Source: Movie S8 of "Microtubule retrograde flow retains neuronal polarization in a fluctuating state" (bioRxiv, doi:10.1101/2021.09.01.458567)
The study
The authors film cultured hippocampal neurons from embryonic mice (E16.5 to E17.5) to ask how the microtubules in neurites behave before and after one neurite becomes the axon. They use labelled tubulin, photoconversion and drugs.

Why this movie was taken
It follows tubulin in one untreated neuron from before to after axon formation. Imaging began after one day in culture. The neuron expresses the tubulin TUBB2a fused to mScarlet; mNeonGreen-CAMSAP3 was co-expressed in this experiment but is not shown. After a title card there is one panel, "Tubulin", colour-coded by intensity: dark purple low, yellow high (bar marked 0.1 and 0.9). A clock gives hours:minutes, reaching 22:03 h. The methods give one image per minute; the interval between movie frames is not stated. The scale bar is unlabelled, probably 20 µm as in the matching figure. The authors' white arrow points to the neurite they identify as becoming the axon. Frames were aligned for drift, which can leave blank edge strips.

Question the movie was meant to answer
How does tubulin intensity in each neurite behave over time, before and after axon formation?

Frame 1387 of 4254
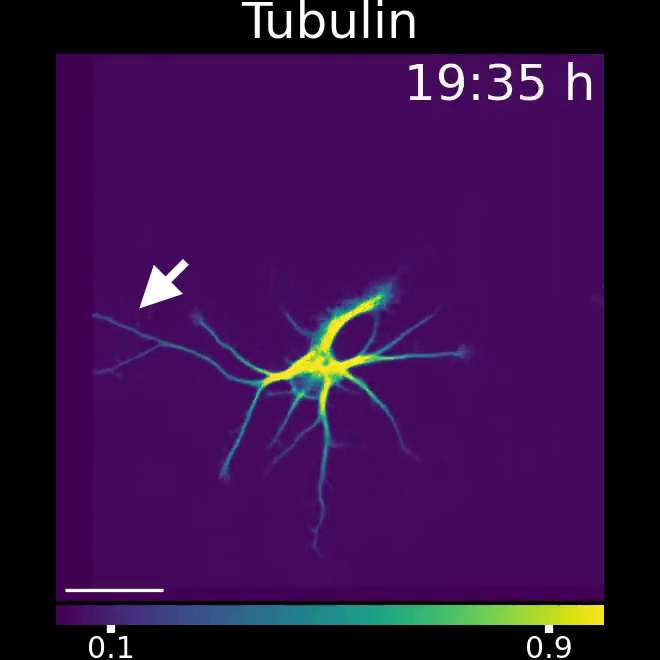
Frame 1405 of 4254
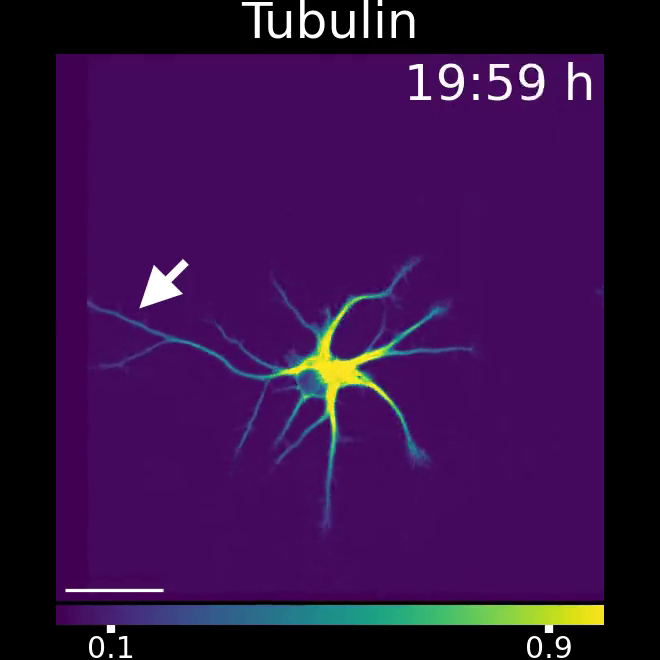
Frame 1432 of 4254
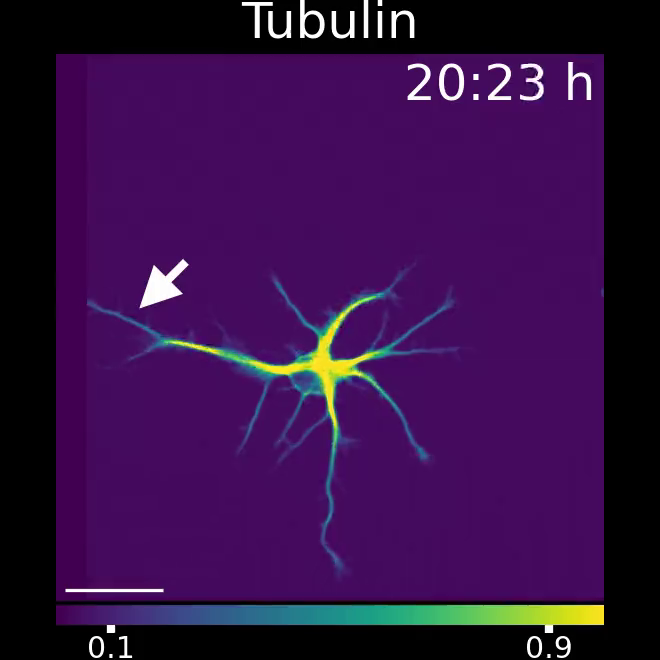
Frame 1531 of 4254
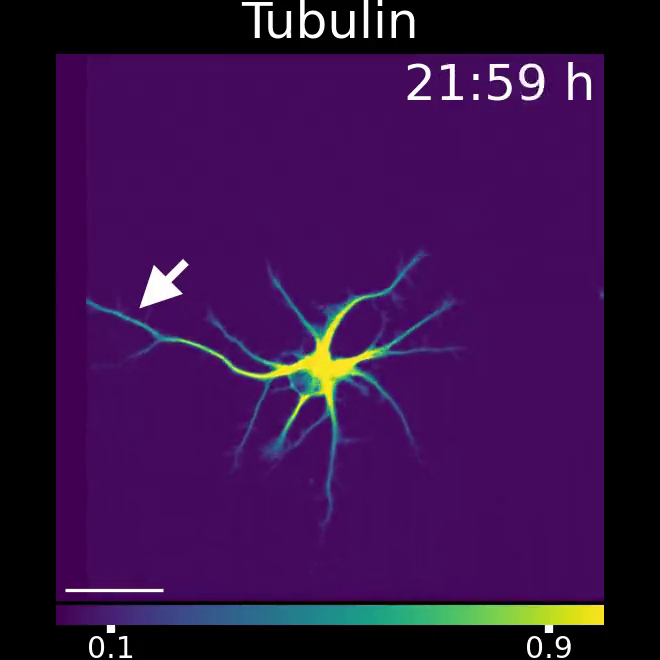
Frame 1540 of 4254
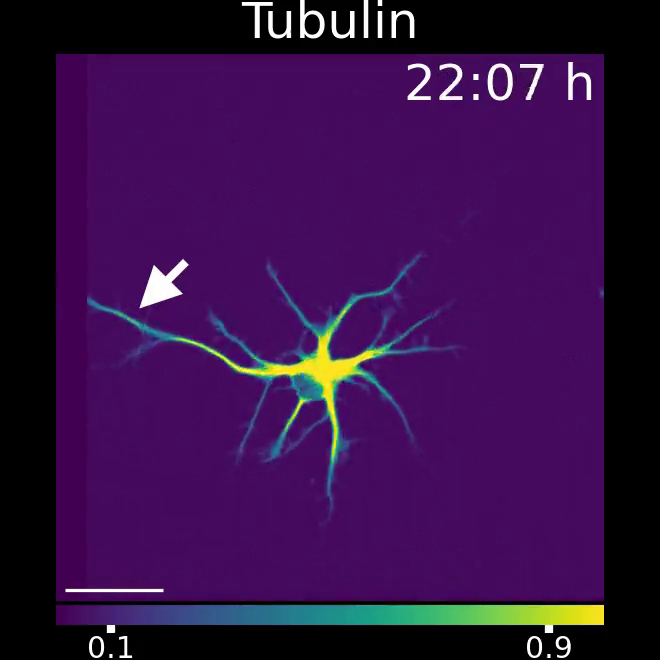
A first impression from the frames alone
Tubulin fills may travel around the soma in a fixed rotational order, twice in succession. Seen in the frames and notes: fills peak in the upper neurite (about 19:37), the lower neurite opposite the axon (19:55), the longest lower neurite (20:11), the presumptive axon (20:25), then the upper and short upper neurites (20:39-20:43). A second round follows: the neurite opposite the axon (21:15-21:30), the longest lower neurite (about 21:40), then the short neurite under the soma and the axon (about 22:00). Both rounds run in the same sense (clockwise in this view), about 90 minutes apart. A looser round may occur at 11:45-13:55 (axon, upper, opposite neurite, lower pair, axon surge). The notes describe drawing in turn on a shared supply but not an ordered rotation. Inference: an excitable signal or actin wave circling the soma, or a turning central microtubule array, could open neurite bases one after another. Against it: the axon's lower sister fires out of order at 20:43, the upper neurite pulses extra times, and four neurite groups have only six cyclic orders, so chance is a real alternative.

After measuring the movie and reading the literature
Neurite tubulin fills do not circle the cell
In one young nerve cell filmed for 22 hours, tubulin brightens in one arm after another, and near the end four of eleven arms happen to fill in clockwise order twice, but over the whole film the order is no more rotational than chance.

Young hippocampal neurons brighten one neurite after another as tubulin accumulates and drains. The first reader saw these fills go clockwise round the cell body twice between 19:35 and 22:07. I recovered intensity from the colour scale, merged the movie's three passes into one series sampled every 2-4 min, corrected a registration jump of up to 11 px at 19:35-19:45, and traced eleven neurites.

The named fills are real: upper (19:39), opposite (19:53), long lower (20:11), axon (rise 20:18, top 20:33), upper again (20:32), then opposite (21:15), long lower (21:39) and axon (rising at the end). But the circle uses 4 of 11 neurites and leaves out fills between, such as the short under-soma neurite at 20:06 and 21:08 and the upper at 21:18. Counting all eleven, the window has 7 clockwise and 9 counter-clockwise steps.

Over 22 h the order is not rotational: 57 clockwise v 40 counter-clockwise steps by onset, 52 v 45 by peak, and none of 18 variants reaches p<0.05 when each neurite's events are shifted independently. Clockwise was the least common of six four-neurite orders at the standard threshold. Some results lean the other way: late-window lag asymmetry (p=0.002-0.006) and the largest fills only (p=0.040 uncorrected). The first is matched somewhere in 83-91% of shuffled films; the second holds at one of four thresholds. The double round itself arises in 12.5% of shuffled films for this order and 93% for any order. The earlier 'looser round' lies in a stretch that leans counter-clockwise. A simulated 90-min rotation was found 40 of 40 times with 8-min jitter but 8 of 40 with 20-min jitter, so a very irregular one is not excluded. Movie S10: no significant rotation in 0 of 3 cells' favour, that is, none of three, with power unmeasured.

In this cell fills are negatively correlated on average (r -0.15; 6 of 10 pairs negative). The S10 control and pa-blebbistatin cells show only a trend and the taxol cell the opposite, so this is not general. Supply limits or mutual inhibition are untested.

Fig. 3I plots four neurites of this cell and Figs. 3A and 4G draw turn-taking as a circle, without an order test in what I read. Actin-wave papers, the nearest being PMC4805541, call entry into neurites stochastic or random.

Verdict: genuine fills, chance order; one cell; rotating-wave interpretation not supported.

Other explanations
1. A persistent wave or turning microtubule array circling the soma (about 2%). For: two clockwise passes in 4 of 11 neurites. Against: clockwise not enriched over 22 h; a reversed stretch at about 12:00-16:00; a regular 90-min rotation would have been detected in 40/40 runs.
2. Transient rotation only in the last 2.5 h (about 5%). For: lag asymmetry p=0.002-0.006. Against: window chosen post hoc; as large somewhere in 83-91% of surrogates; absent with 7 or 9 neurites (p=0.128, 0.948); 7 CW v 9 CCW steps.
3. A non-rotational preferred order, upper > axon > opposite > lower (about 10%, compatible with the leading explanation). For: 11 four-step runs at prominence 50, best-of-six p=0.005. Against: best-of-six p=0.74, 0.41, 0.23 at 25, 35, 70, so 1 of 4 thresholds; one cell.
4. Display or registration artefact producing the fills (<3%). For: shift of up to 11 px at 19:35-19:45; saturated bases. Against: fills remain after re-registration and in unsaturated segments; no repeated frames inside the time axis.

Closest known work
Nearest: PMC4805541 (passages opened): actin waves enter different neurites 'in an apparently stochastic fashion without an obvious pattern or frequency' (Fig. 1f), widen them and raise microtubule polymerisation. Same: irregular turn-taking. Differs: actin, judged by eye; here tubulin, tested against surrogates in one cell. What is left as new is only that negative test, not a phenomenon.
PMC13538037 (passages opened; same lab): soma-initiated oscillator; one neurite extends at a time; each new wave enters 'a different neurite in a stochastic manner'. Differs: actin and growth.
PMC5372798 (passages opened): waves produced at a constant rate in the soma and distributed randomly along neurites; its Fig. S3, on direction of successive waves in two-branch cells, not seen.
PMC3911915 (passages opened): model of competition for tubulin; compatible with the negative correlation.
PMC9635824 (passages opened): the source paper as published.
PMC9635826: abstract opening only.

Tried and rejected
First tracing without re-registration lost several neurites at 19:35-19:45; a soma-based registration under-corrected; replaced in a check. The Fourier-mode and lag tests missed some of the weaker injected rotations, so the event-order test with its own positive control carries more weight. First Movie S10 run included a loop-boundary frame; repeated without it. The order upper>axon>opposite>lower was dropped as threshold-dependent. Negative correlation is not claimed beyond this cell: S10 control r -0.08 (p=0.09), pa-blebbistatin r -0.08 (p=0.14), and taxol is opposite, r +0.43.

